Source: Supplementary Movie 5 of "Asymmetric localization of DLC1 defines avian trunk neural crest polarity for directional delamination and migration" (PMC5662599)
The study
The authors ask how neural crest cells from the trunk of chick embryos set up a front and a back when they leave the neural tube and migrate. They study the small GTPase RHOA and DLC1, a RhoGAP (a type of protein that switches RHO GTPases off). Neural tubes are electroporated with DNA, dissected, and cultured on fibronectin-coated dishes, where neural crest cells crawl out and are filmed live by confocal microscopy.

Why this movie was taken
It is one of a set comparing cells carrying a control GFP vector, full-length DLC1, or a dominant-negative DLC1. This one shows a cell overexpressing full-length DLC1. Red is Lifeact-mCherry, which labels the actin cytoskeleton. Green is EGFP with a nuclear localisation signal; the expression vector makes it together with DLC1, so it marks the nucleus of a transfected cell. Single panel; 1 min between frames, about 40 min in total. No clock is printed. A scale bar is drawn, but its length is not stated for the movie (the matching figure uses 20 µm).

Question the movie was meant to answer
How do the cell's shape, its protrusions and its movement behave over time when DLC1 is overexpressed?

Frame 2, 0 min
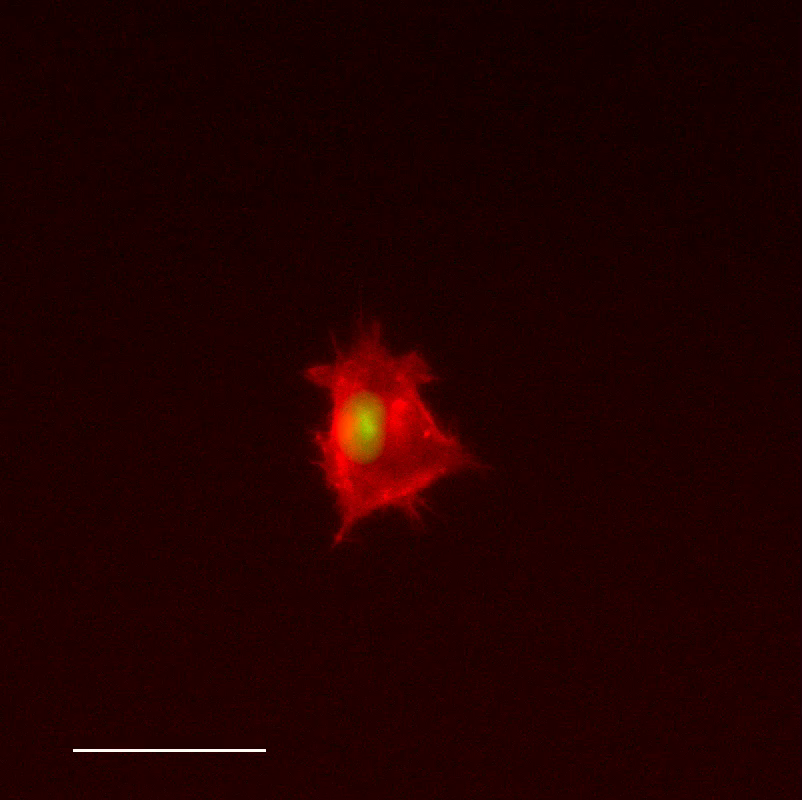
This is a trunk neural crest cell that has left its cultured neural tube and now sits alone on fibronectin, with no neighbour in view to bias its direction. In migrating cells generally, RAC-driven actin polymerisation pushes a broad lamellipodium forward, while RHOA, through ROCK and myosin II, contracts the cell body and rear and restrains protrusion there. DLC1 speeds GTP hydrolysis on RHOA and so switches it off; where it acts could therefore help decide which side becomes the front. Nuclear EGFP identifies this cell as carrying the DLC1 vector, though it shows neither where DLC1 is nor how active RHOA is. The experiment asks whether excess DLC1 disturbs front–rear organisation.

At the start the cell has no single clear front. Lifeact shows short spikes and small actin-rich lobes around much of its perimeter: a ruffled, spiky cluster at one end, pointed corners and thin fibres at the other. Between the corners, actin lines straight or slightly concave edges, which suggests that the cortex still bears tension, so contractility is probably not abolished. The oval nucleus lies off-centre against one flank. Such multipolarity would fit RHOA being lowered all around the cell, but a control cell can look like this while turning, so only the coming frames can show whether one protrusion wins.

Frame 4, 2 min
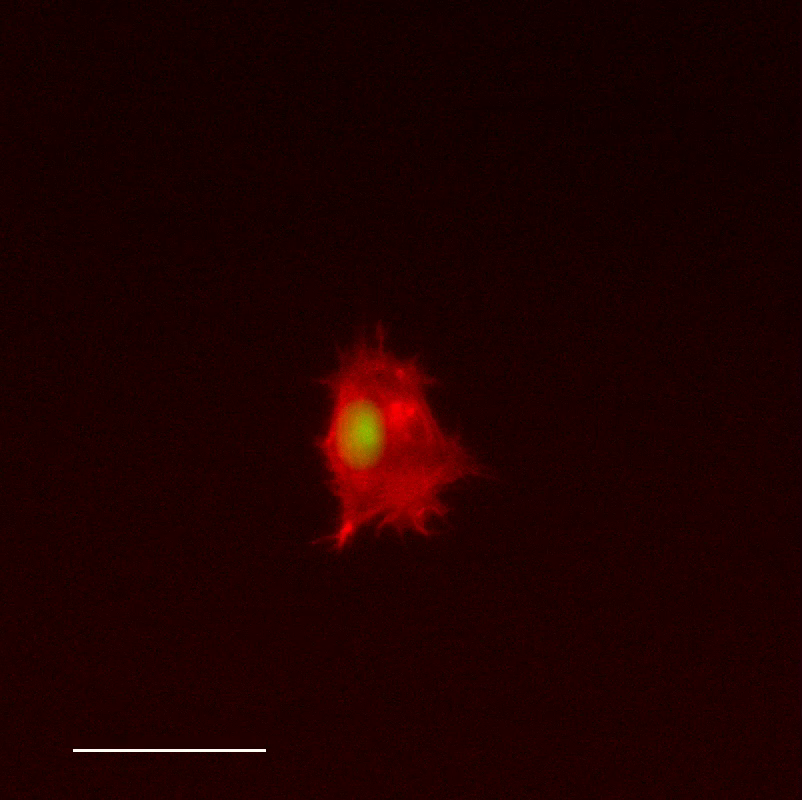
The cell is rebuilding its edge in several places at once without committing to a front. At the ruffled end, the two side lobes withdraw within two minutes, leaving thin spikes, while a fine central protrusion persists. The flank beside the nucleus sends out a forked spike by 1 min and has drawn it back to a blunt bump by 2 min. At the opposite end, the concave edge between the two pointed corners pushes outward and grows short, curved actin spikes. Lifeact no longer marks a distinct band along that edge, so tension there has probably eased as actin polymerisation took over, although a small focus shift could also dim the band. The tension I inferred earlier therefore seems local and short-lived.

Lowered RHOA could allow such protrusion on several sides, but ordinary exploration by an unpolarised cell would look similar this early. Both pointed corners hold their places, probably through adhesion to fibronectin, and the nucleus shifts only slightly, so protrusion is not yet producing clear migration. An actin-rich patch beside the nucleus persists, its identity unresolved.

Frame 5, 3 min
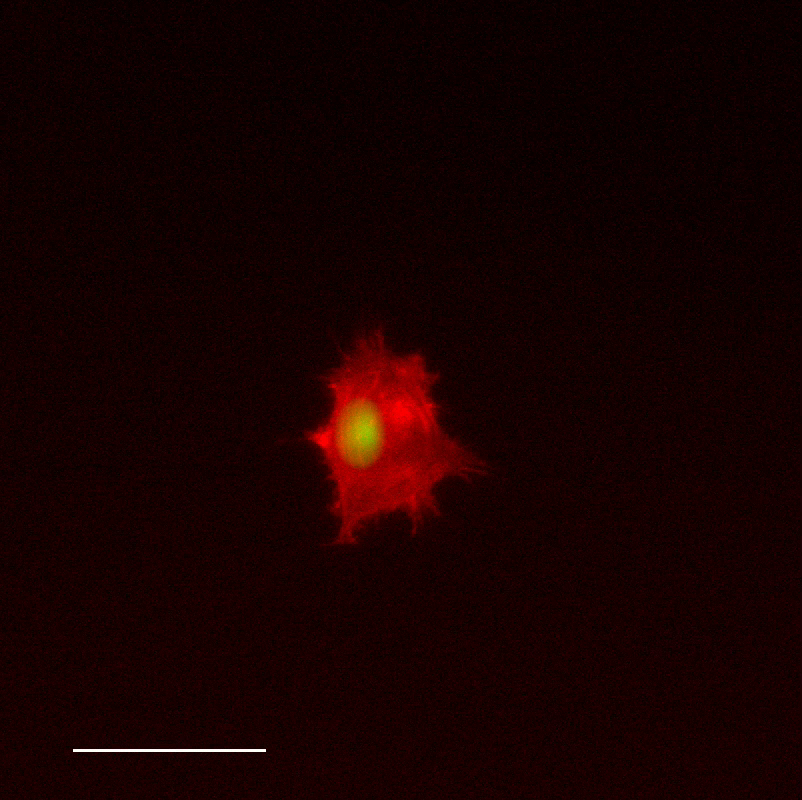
The cell now reopens a protrusive site on the flank beside the nucleus, where it had withdrawn a forked spike a minute before, while other sites weaken, so sites still compete without a winner. The blunt bump left there grows within a minute into a broader point packed with actin, with a faint fibre reaching beyond it. This probably reflects a local burst of polymerisation, perhaps with new adhesion, though contraction bunching actin at an anchored point could look similar.

Across the cell, the ruffled end rebuilds a lobe on one side and its central tuft widens. The edge that pushed out at the opposite end has partly drawn back into a concave arc, losing most of its curved spikes, so that advance was not stabilised. Its neighbouring corner stays in place but loses its dense actin. Curved actin bundles, now clearer along the far flank, suggest that some contractile structure remains, unless focus shifted. The nucleus barely moves, so the cell reshapes itself without travelling; whether excess DLC1 is the cause needs the control.

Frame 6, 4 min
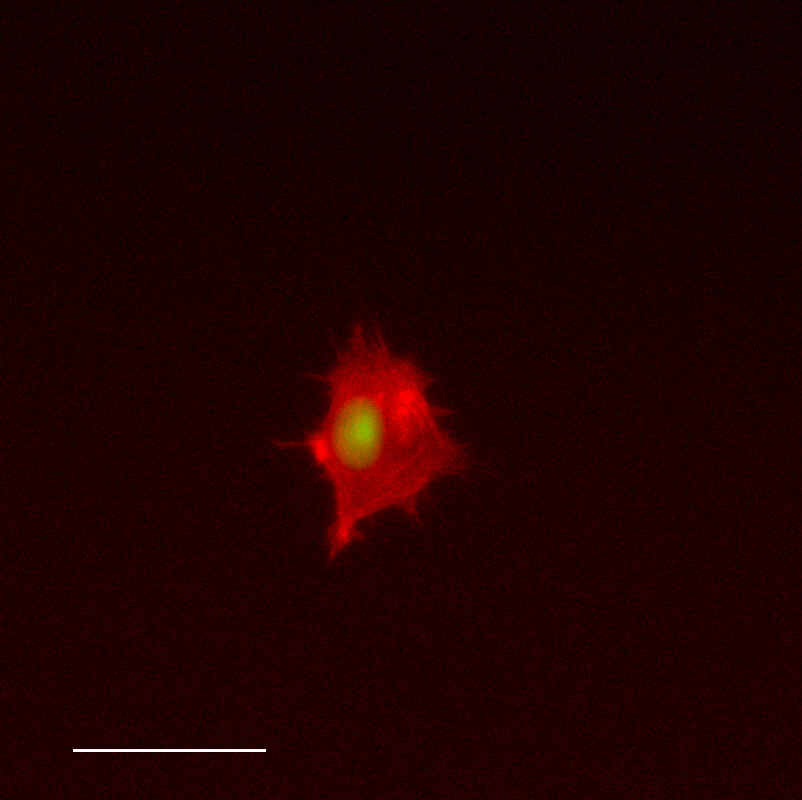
The cell now pulls in much of its outline while elongating at one corner, so retraction joins the contest between protrusions. The flank point beside the nucleus shrinks into a dense actin knot against the cell body, leaving a clearer thin fibre whose tip has hardly moved. This makes the earlier alternative more likely: contraction bunching actin at an anchored site, rather than a growing front.

Across the cell, the far pointed corner draws back, the rebuilt lobe at the ruffled end flattens, and one of the two corners at the opposite end loses most of its spikes. The edge between those two straightens, with actin bundles running parallel to it, probably because actomyosin tension persists despite excess DLC1, though myosin and RHOA activity are not seen. The other corner lengthens and fills with actin, while the ruffled end keeps sending out thin spikes. With protrusion still at opposite ends and the nucleus almost still, no front has won.

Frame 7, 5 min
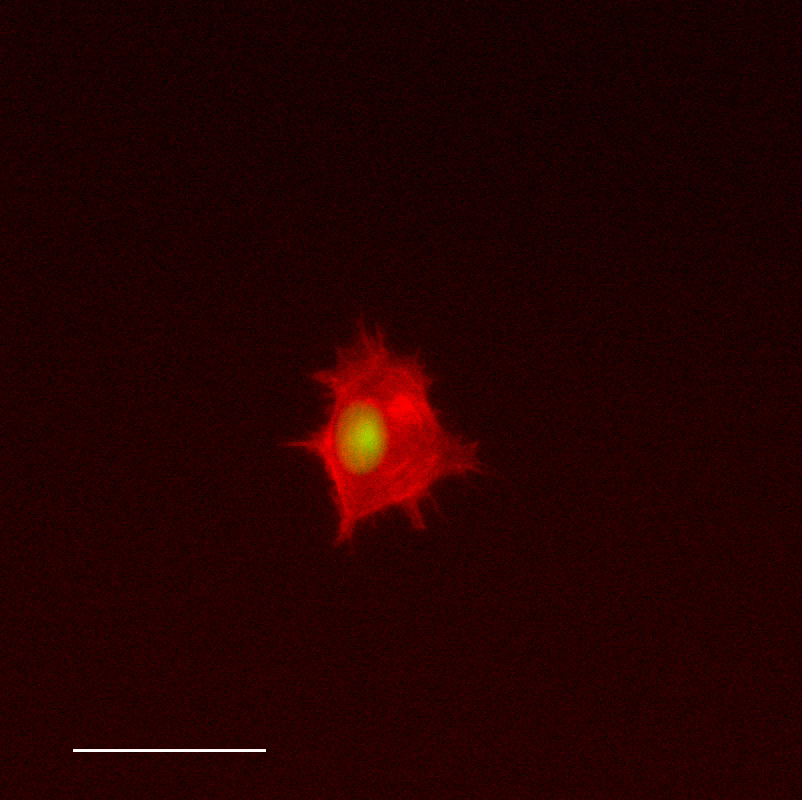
The cell reverses the previous minute's pattern: the corner that was lengthening gives way, while sites that had been retracting protrude again. That corner shortens and loses its dense actin, so its elongation did not mature into a front. The far pointed corner pushes out again as a small splayed lobe with spikes, the second corner at the opposite end thickens into a blunt projection, and a thin spike beside the ruffled end widens into a point. Actin polymerisation is probably restarting at these separate sites.

On the flank beside the nucleus, the actin knot disperses and Lifeact now marks the edge between it and the shrinking corner, perhaps as a tensed cortical bundle. The knot was therefore brief, and its fibre shortens slightly, so any anchorage there is yielding. Protrusions turn over within about a minute, and the nucleus barely shifts. Global RHOA lowering could weaken the restraint that keeps one side quiet, but visible bundles still argue against complete loss of contractility.

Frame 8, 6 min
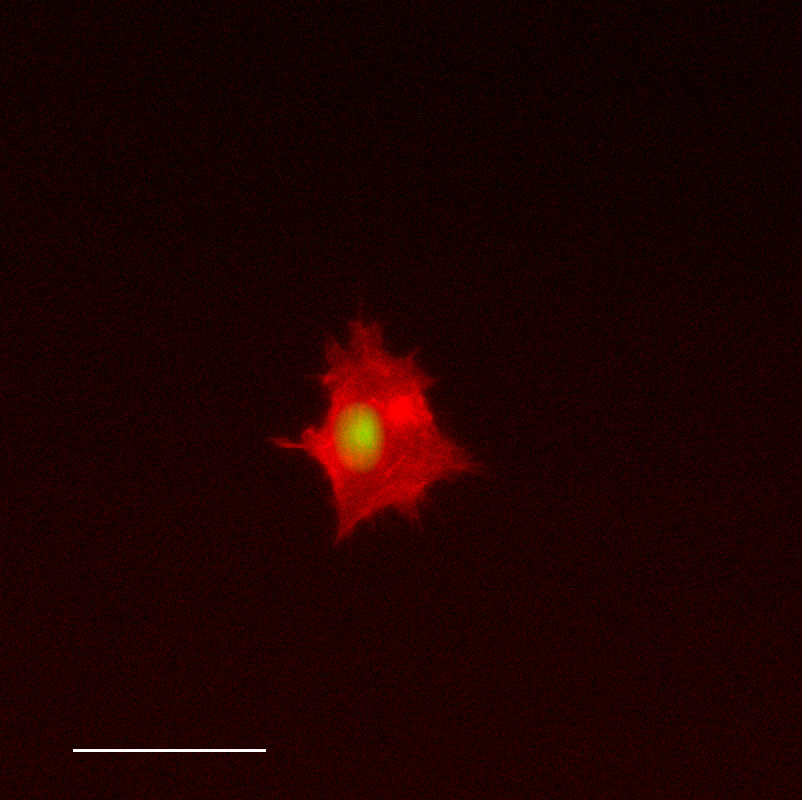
The cell converts spikes into broader sheets at several sites, still without choosing a front. At the ruffled end, actin fills in between the thin central spikes to make a blunt lobe, with a second small lobe beside it, while the neighbouring side point thins. Branched actin polymerisation between existing bundles, probably RAC-driven, would produce this webbing.

Beside the nucleus, the flank fibre lengthens again and its tip widens, while a small rounded ruffle curls up at its base. My earlier view that its anchorage was yielding was therefore premature: this site is renewing protrusion.

The far corner's splayed lobe collapses to a narrow tip on a wider base, the blunt projection shrinks to a spiky fringe, and the corner between it and the flank tapers to a point. The actin bands along the flank and the nearby concave edge stay about as distinct as before, and long internal bundles run toward the tapered corner, so contractile structure probably persists while protrusion spreads. The nucleus hardly moves, so this remodelling still yields no net travel.

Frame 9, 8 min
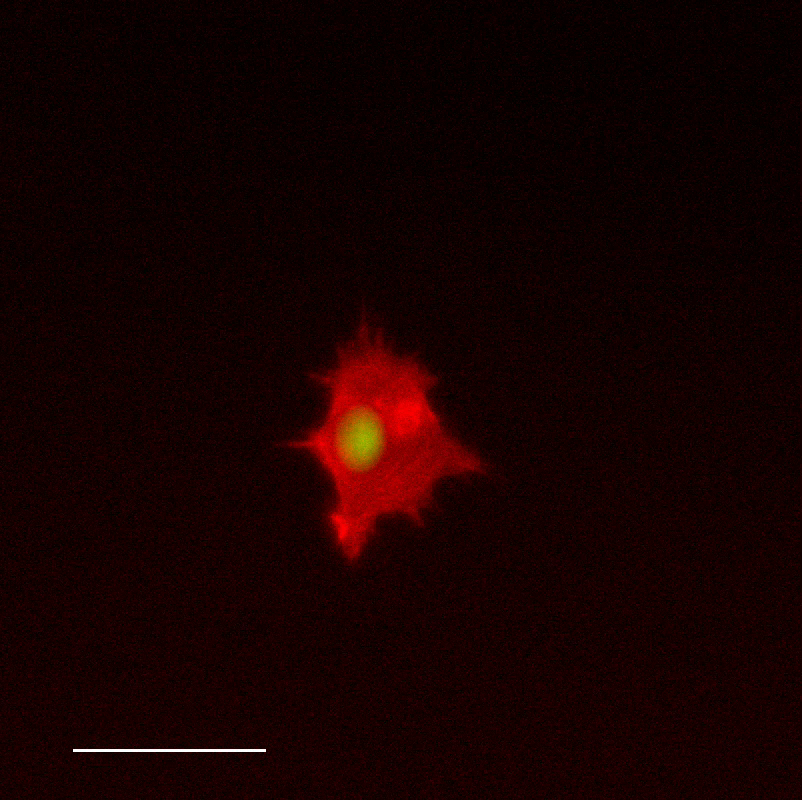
The cell renews protrusion at the corner that had tapered to a point, and gains more spread area here than it loses elsewhere. This corner lengthens past its earlier tip and widens into a lobe, with dense actin packed along its flank-facing side. The dense actin probably marks a polymerisation burst or a folding ruffle, though contraction bunching actin there could look similar. The same corner lengthened at 4 min and collapsed a minute later, so it is a candidate front only if it lasts.

At the ruffled end, the webbing draws back and leaves bare spikes, so that sheet was not stabilised. The flank ruffle has also flattened into a tapered base with a thinner fibre, so the renewal I saw there was brief. The far corner keeps its place on a wider base. The edges between the corners curve inward again, suggesting tension still pulls between anchored points. Internal bundles look fainter, but the image is softer, so I would not infer their loss. The nucleus barely shifts, so the cell still has no clear net travel.

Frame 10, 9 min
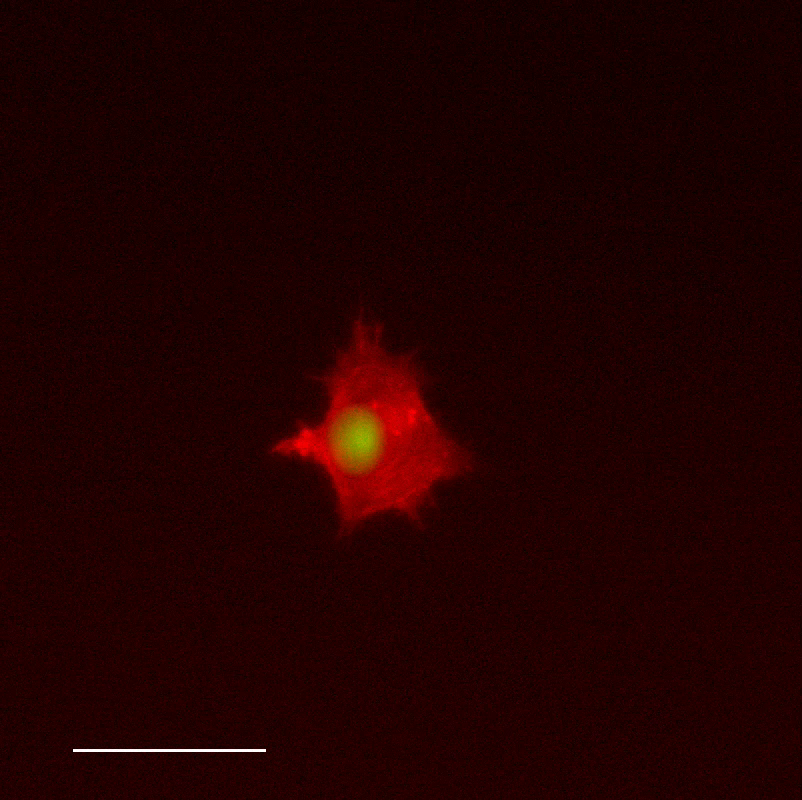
The cell shifts its strongest protrusive activity from the corner that led a minute ago to the neighbouring flank site. That corner draws back, losing its lobe and dense actin, so the candidate front failed as it did at 5 min. Beside the nucleus, the thin flank fibre thickens into an actin-packed, tapered projection, while its tip barely advances. Polymerisation is probably filling out an existing fibre, though contraction bunching actin at its base is also possible. The two sites may compete for actin or RAC activity, but one exchange cannot show that.

Lifeact again traces a curved bundle along the concave edge between the two corners at that end, consistent with tension between anchored points. Fine internal bundles are also visible again, so some contractile structure probably persists despite excess DLC1. The patch beside the nucleus now appears as several bright spots, perhaps because the focus changed. The nucleus stays nearly in place, so the cell still gains no clear net travel.

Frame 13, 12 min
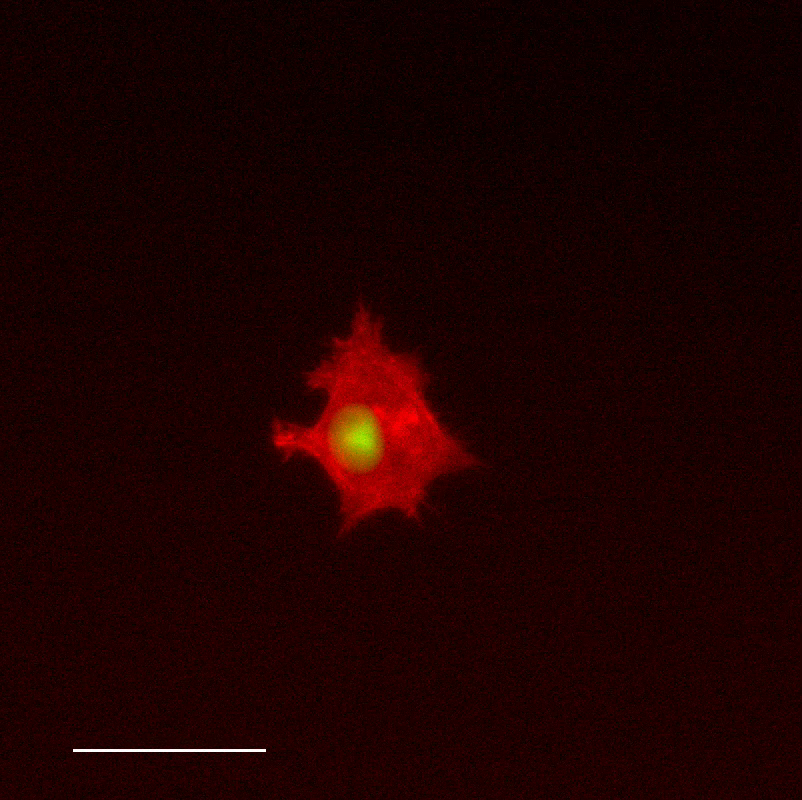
The cell keeps reusing the flank site beside the nucleus without turning it into a front. That projection first thins into a fibre with a curled tip, then pulls back into a short, actin-dense cone, and by 12 min extends again with a splayed, spiky end. Its base endures while its tip turns over within a minute, so adhesion probably holds the base while polymerisation and contraction alternate beyond it.

Elsewhere, actin-rich ruffles flare briefly at the second corner of the opposite end and on the far shoulder of the ruffled end. As these fade, a lobe spreads on the nuclear-side shoulder and the central tuft fills in. The corner neighbouring the flank site is sharp again as that site regrows, weakening my suggestion that the two compete.

Lifeact bundles along the far flank and concave edge suggest that tension persists. The nucleus stays almost still: protrusion is vigorous but uncoordinated, consistent with failed front–rear restraint, though not proof of it.

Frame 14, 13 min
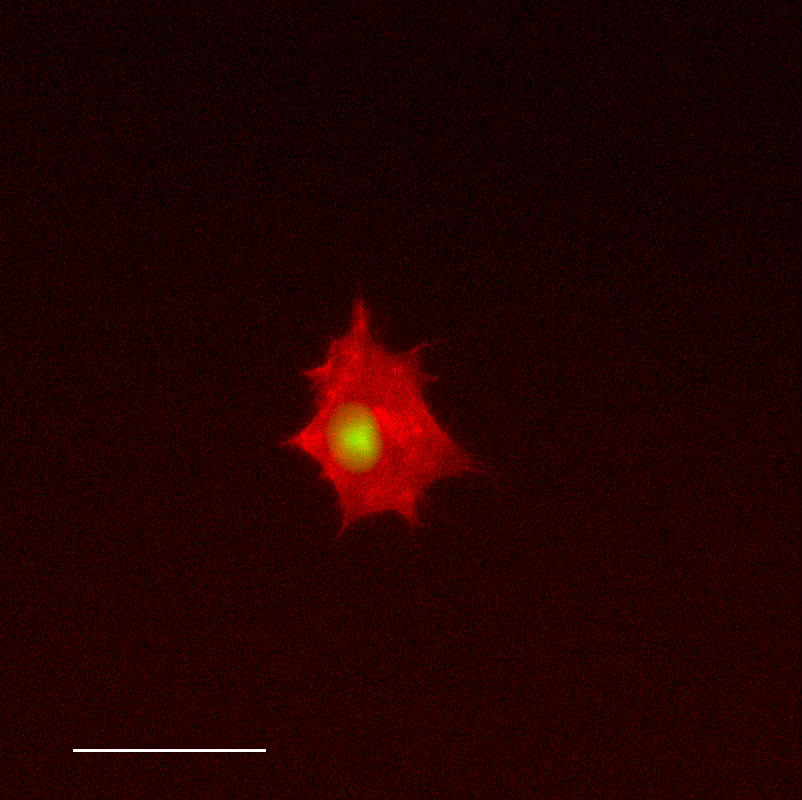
The cell pulls in its broad protrusions and is left with thin spikes, so the sheets it built a minute ago fail at several sites together. Beside the nucleus, the splayed projection collapses into a short, actin-dense cone whose fine fibre still reaches almost to the old tip. The fibre probably stays stuck to fibronectin while contraction draws the rest back, repeating this site's earlier cycle.

At the ruffled end, the filled-in tuft narrows to a single dense spike, and the nuclear-side lobe shrinks to a point. On the far shoulder, the fringe gives way to separate spikes. One reaches beyond the previous edge, so it is probably a growing filopodium and not just a fibre left by retraction. The far corner also frays into fine fibres, while actin thickens at the second corner of the opposite end.

Withdrawal on several sides suggests that contractility remains but is not confined to a rear. The nucleus hardly moves, and no front emerges.

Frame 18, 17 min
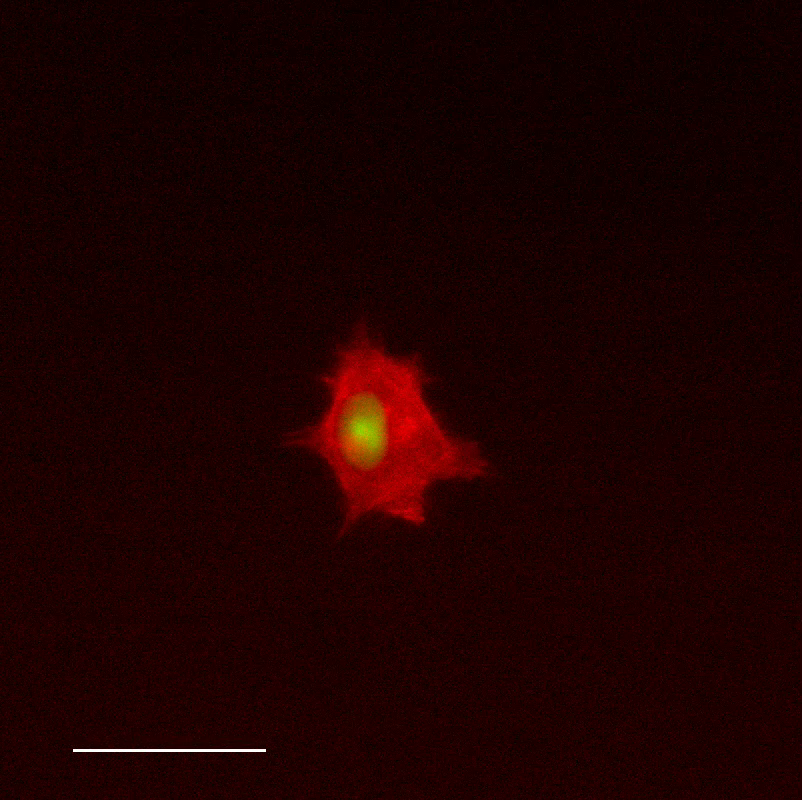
The cell gives up ground beside the nucleus and at the ruffled end while building two broader lobes on the far side, its first hint of one-sided behaviour. The flank projection splays out to its longest so far at 15 min, collapses within a minute, and by 17 min its cone is gone. Thin fibres remain there but end well short of the 15-min tip, so neither the base nor the tip is firmly held. This weakens my idea that adhesion keeps this site's base in place, although the surviving fibres may still be attached at a nearer point.

The ruffled end's central spike repeatedly shortens and reforms, ending blunter and further back. Meanwhile the far corner widens into a lobe and an actin-dense ruffle fills the neighbouring corner, probably through renewed branched polymerisation, both mainly in the last minute. These gains do not make up for the losses: the cell covers about a tenth less substrate than at 13 min.

The nucleus shifts gradually away from the withdrawing flank by a fraction of its width and narrows, perhaps squeezed by cortical tension, though rotation is possible. Earlier lobes failed within a minute, so this is not yet a stable front.

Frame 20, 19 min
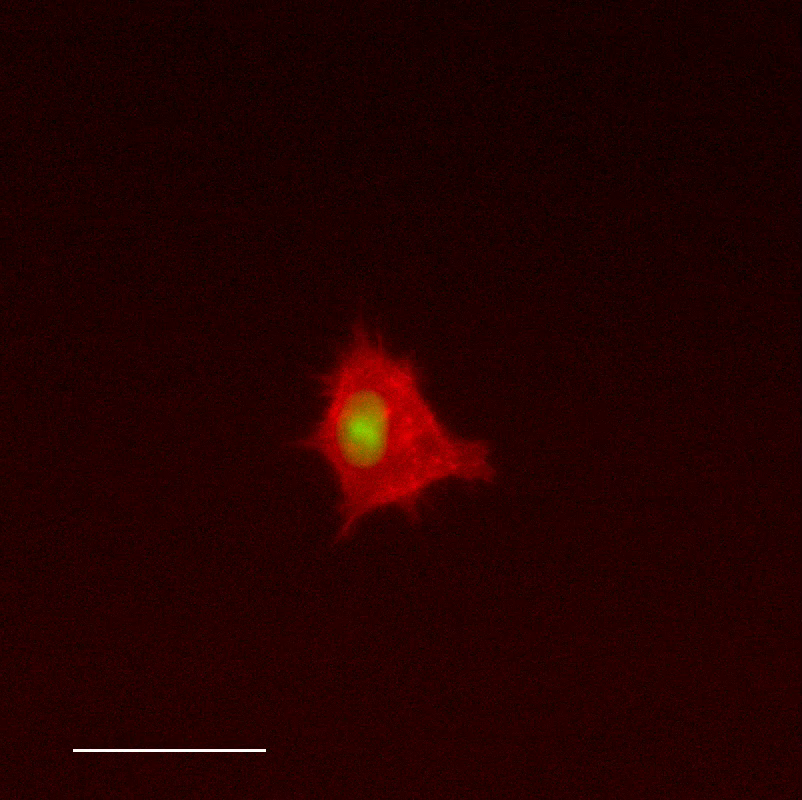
The cell loses one of its two far-side lobes and keeps the other, so the hint of one-sided behaviour only partly survives. The actin-dense ruffle on the second corner of the opposite end collapses within a minute. It leaves thin spikes on a concave edge where Lifeact marks a band, consistent with renewed tension pulling between the neighbouring corners.

The far corner behaves differently: by 18 min its lobe pushes out to its furthest reach so far on a narrowed neck packed with actin. By 19 min the tip has eased back a little, the dense actin has dispersed and the neck is broader, leaving a blunt lobe that still lies slightly ahead of its 17-min edge. A burst of polymerisation followed by a small retraction would explain this, with adhesion probably holding the lobe out. It has outlasted most earlier lobes, but two minutes is short. Actin spots appear near its base, perhaps endocytic or adhesion-related, though a focus change is possible.

Meanwhile the ruffled end regrows several thin spikes, the nuclear-side shoulder bristles, and the flank fibre shortens. The nucleus hardly moves, so its earlier drift has not continued, and the surviving lobe is not yet pulling the cell along.

